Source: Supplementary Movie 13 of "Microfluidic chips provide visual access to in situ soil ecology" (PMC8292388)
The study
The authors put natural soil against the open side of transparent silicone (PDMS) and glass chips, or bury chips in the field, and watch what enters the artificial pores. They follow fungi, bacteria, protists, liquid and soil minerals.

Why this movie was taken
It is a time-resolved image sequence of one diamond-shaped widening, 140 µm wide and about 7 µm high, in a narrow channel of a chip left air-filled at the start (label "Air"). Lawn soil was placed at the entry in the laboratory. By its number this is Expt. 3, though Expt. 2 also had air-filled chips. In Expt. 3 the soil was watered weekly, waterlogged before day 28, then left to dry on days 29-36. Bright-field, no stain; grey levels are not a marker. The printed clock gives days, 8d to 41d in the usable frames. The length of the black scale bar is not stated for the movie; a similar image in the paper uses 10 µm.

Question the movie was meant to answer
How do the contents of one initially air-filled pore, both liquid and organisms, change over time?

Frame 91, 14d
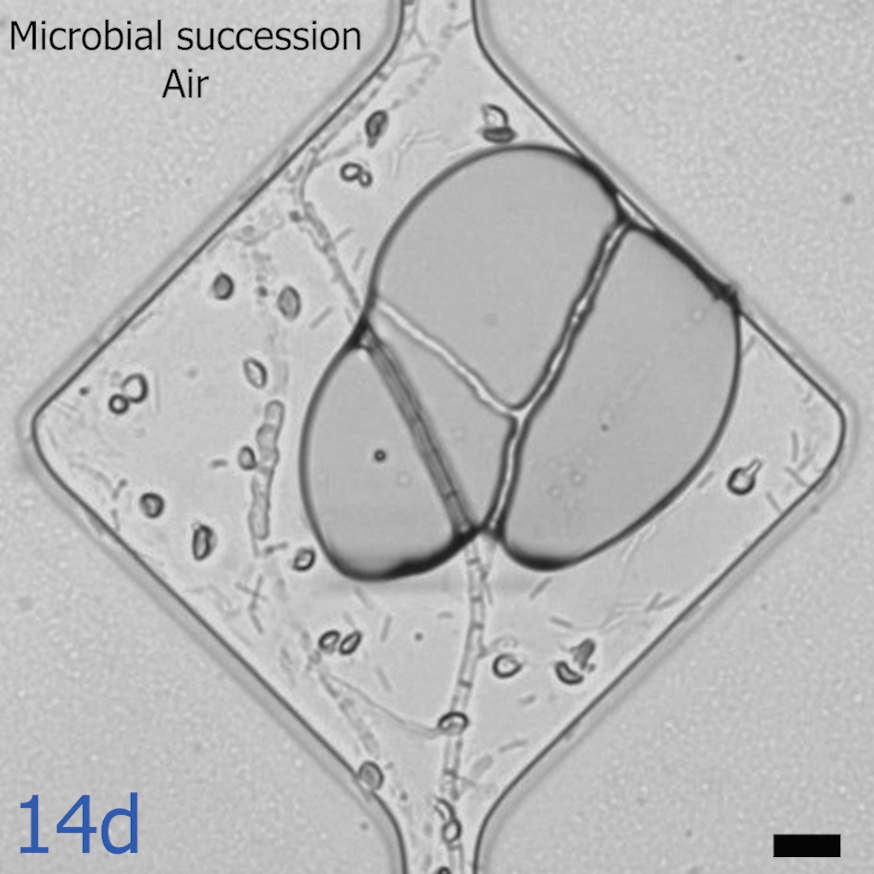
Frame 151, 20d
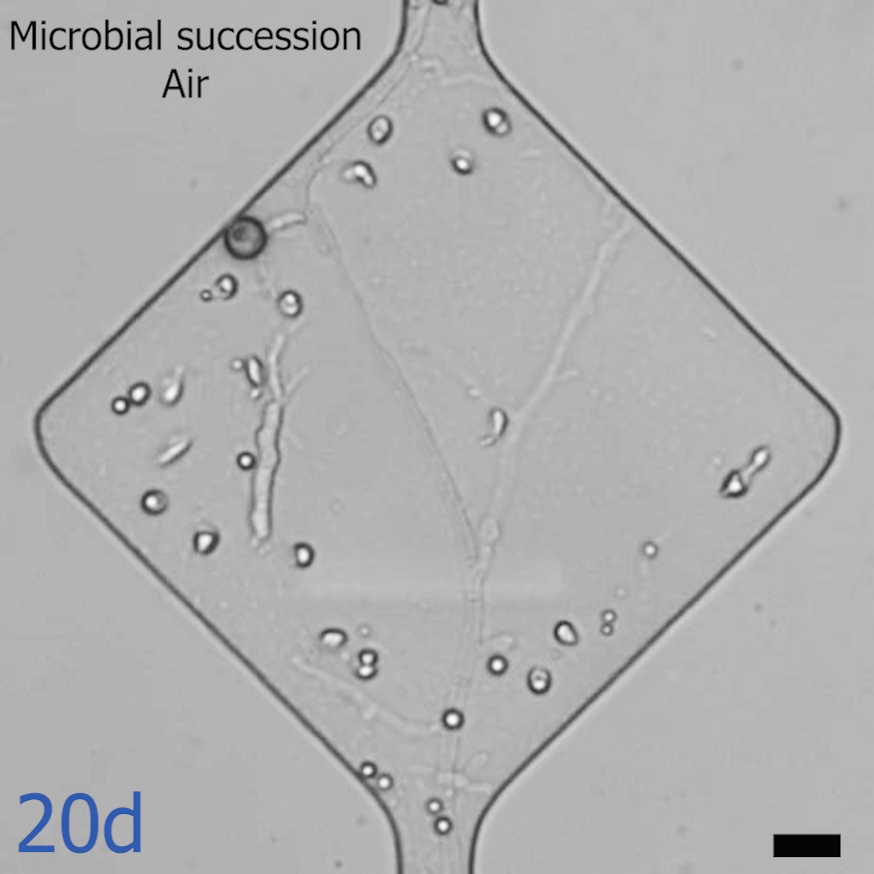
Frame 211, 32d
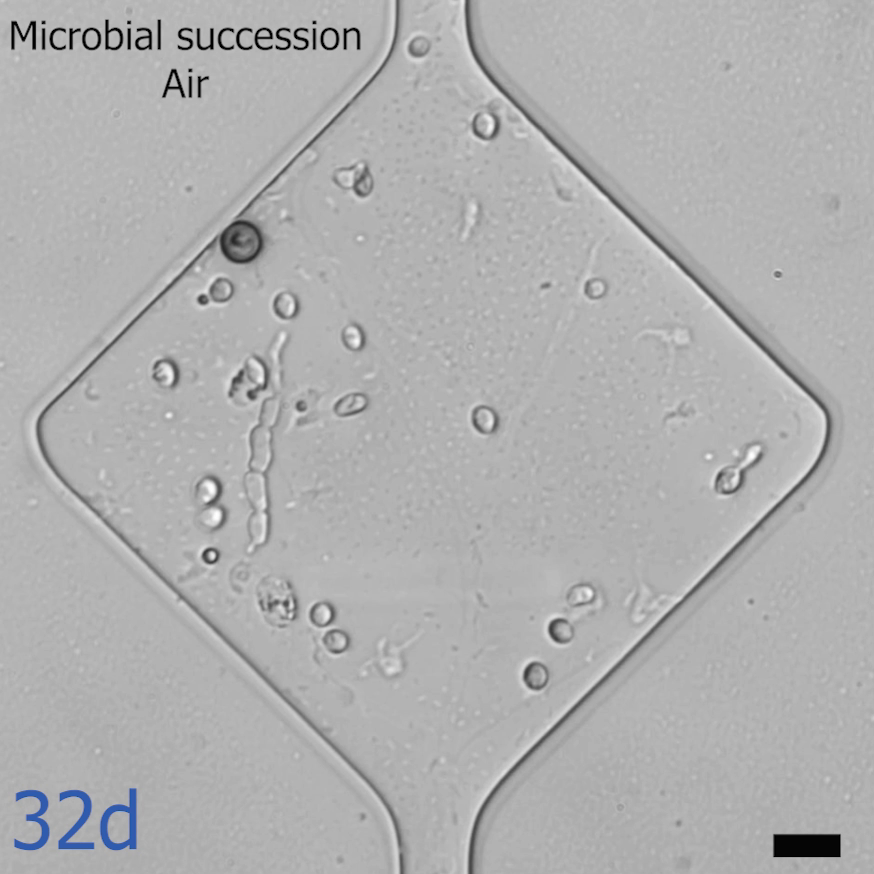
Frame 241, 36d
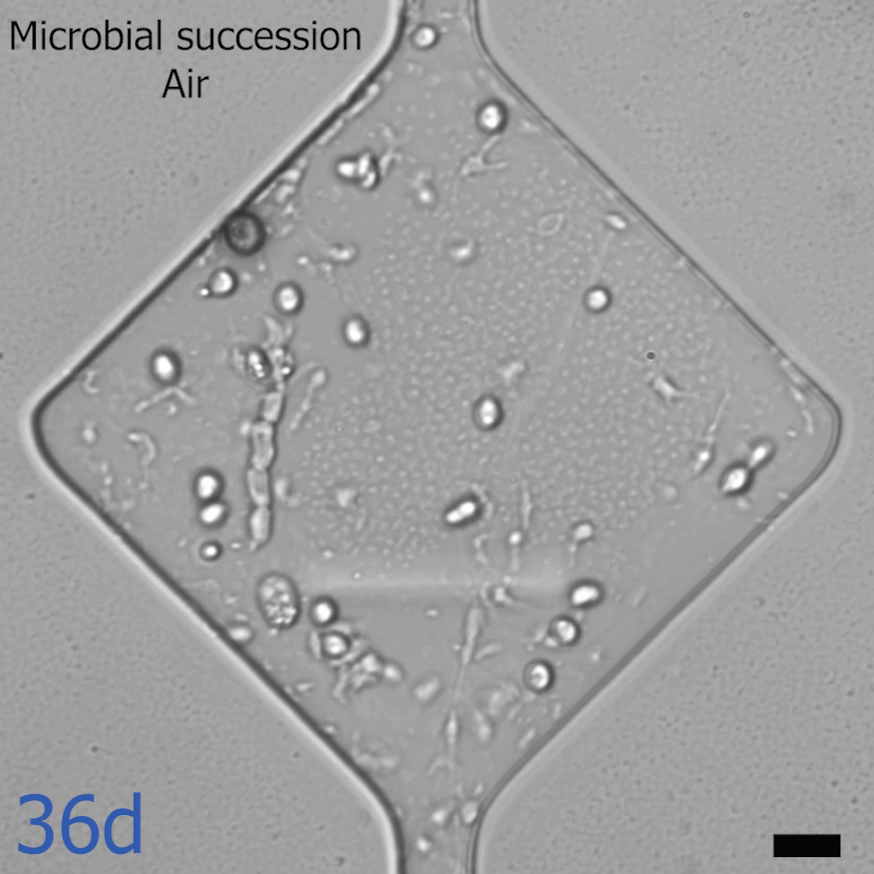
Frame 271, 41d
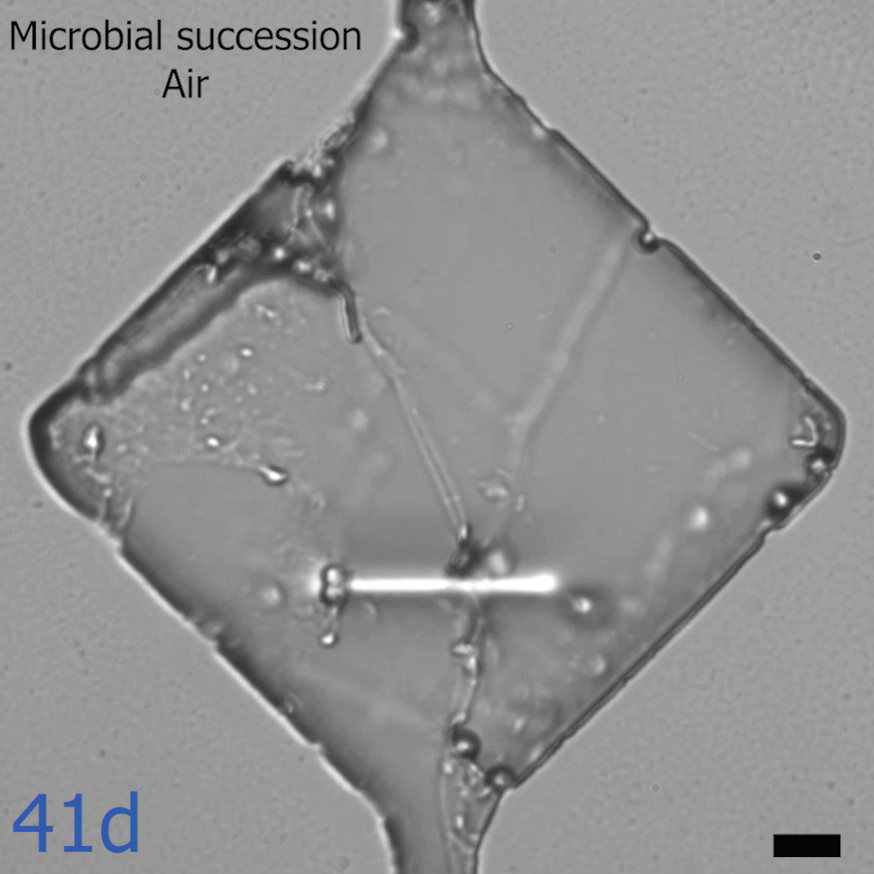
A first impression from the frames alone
Drying brings the old hyphal network back into view on the same tracks. Seen: day-41 strands match both main air-crossing hyphae and, faintly, their connecting strand, after more than two weeks in which most of it was nearly invisible under water. Inference: walls or residue outlast the cells and could act as wicks and scaffolds in the next wet-dry cycle. Regrowth on old tracks is not excluded. A short, dark piece near the wall clump, next to a paler tube, hints that the strand differs along its length in filling, for example water, gas or living contents.

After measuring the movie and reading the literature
Old fungal threads reappear when a pore dries
In one artificial soil pore imaged dry once, on day 41, two fungal threads that had become faint or invisible under water stood out again within about one micrometre of where they had crossed the pore three to four weeks earlier, most likely because the threads or their walls had stayed in place.

What could not be tested comes first: the movie has no stain, no focus series and no rewetting, so whether the strands were dead, why their contrast returned, and whether they guide water are all open. The one test of generality I could run, in a second pore, was not clean.

A fungus crossed an air bubble in this pore on days 12-14 as a V of two strands with a thin connector. Water then filled the pore, bacteria and protists entered, and by day 41 it had dried. The V is seen again. The movie is ten stills, so this is two of two main strands, in one pore, in one picture. After aligning the walls to about 1 pixel, the centre lines of both strands on day 41 lie within 3.5 pixels, about half a micrometre, of days 12-20. Most texture comparisons agree within 4 pixels, but the right strand against day 18 peaks 10 pixels away and the left against days 12 and 14 peaks 14 pixels away, where menisci flank the hyphae. The connector matches by eye and by a weak peak that does not pass a shuffle test.

The claim that the network was hidden for over two weeks is too strong. Both strands show under water on days 18 and 20. The left is below detection on days 28, 32 and 36; the right is still traceable on day 32. Focus differs among these stills.

The simplest reading is that the same filaments or their walls stayed put and show better against air than against water (established optics). A hypha-free pore dries without strands. In another hyphal pore most strands look retained and bold when dry, but position could not be confirmed by the shift search, and one curved cross-strand appears straightened and moved by 6-7 µm, by eye. Strands therefore need not return on old tracks.

Regrowth is unlikely but not excluded. Residue is possible for the pale right strand; the left looks like a tube. The dark short piece is real but its filling is unknown.

The paper prints these stills in Supplementary Fig. 4b, marking only air on day 41; the passages found do not remark on the strands. Dried hyphae persisting in chips and wicking water are already described (PMC11596943). What remains is a small single-pore example of expected behaviour. A focus series through drying and rewetting, with wall and viability stains, would settle the rest.

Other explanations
1. Residue or imprint on PDMS/glass along the old hyphae rather than walls (~10%). For: right strand is a broad, defocused pale band; fine dots fill the former bubble area on d28-36. Against: left strand is a crisp double-lined tube on d41. The right band could also be a strand at another depth.
2. Regrowth on old tracks between d36 and d41 (~5%). For: 5-day gap, no stain; left strand not detected on d28-36. Against: two strands and their meeting point reproduced; right strand still traceable on d32; no tips seen; pore drying.
3. Living hyphae throughout (~25%, a variant of 'same strands'). For: MOESM16 keeps septate, intact-looking stems to d36. Against: left strand loses contrast from d18 (focus also changed).
4. Focus is the main cause of the return, drying minor (~25%). For: d20 shows both strands under water. Against: hyphae in MOESM16 look boldest on d41. One focal plane per day cannot separate them.
5. Registration or display artefact: unlikely; wall residuals ~1 px and most strand shift searches peak near zero.

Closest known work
Nearest opened: PMC11596943 (opened, passages): fungi in microfluidic soil models dried then rewetted; air enters along the path of hyphae, and water wicks through dried fungal biomass. Same: dried hyphae remain in chip pores and conduct water. Differs: axenic fungi, device scale, no matching of single strands before, under water and after. PMC8292388 (source, opened by passages and figures): same stills, hyphal menisci, necromass; does not state track persistence in the passages found. PMC6061471 (opened, passages): bacteria migrate along old hyphal networks in soil; no drying imaging. PMC13637486 (opened, passages): liquid drawn where hyphae grow in an air channel; growing oomycete, no old strands. PMC5467244, PMC11194057, PMC10469842: listings only. What is left as new: the single-strand position match in one soil-inoculated pore, which is small.

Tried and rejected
Mirror-symmetry centring failed for connector and lower stem (other objects in window); connector retraced on day 14 and held only as a weak match. MOESM16: first registration failed at the upper walls; the second worked to ~1 px for d14-36 but left 1.3-5.6 px at d41, and its shift search was not clean: interior best offsets of 9-24 px, beating large shifts by 0.02 at most; the crossbar region had no match near zero. Swapping in MOESM16's network against this pore gave correlations up to 0.29 at large offsets, so branching networks partly match by chance. Day 10 not used (10-21 px residual). No paper found on single strands followed through flooding and drying, in a limited search.

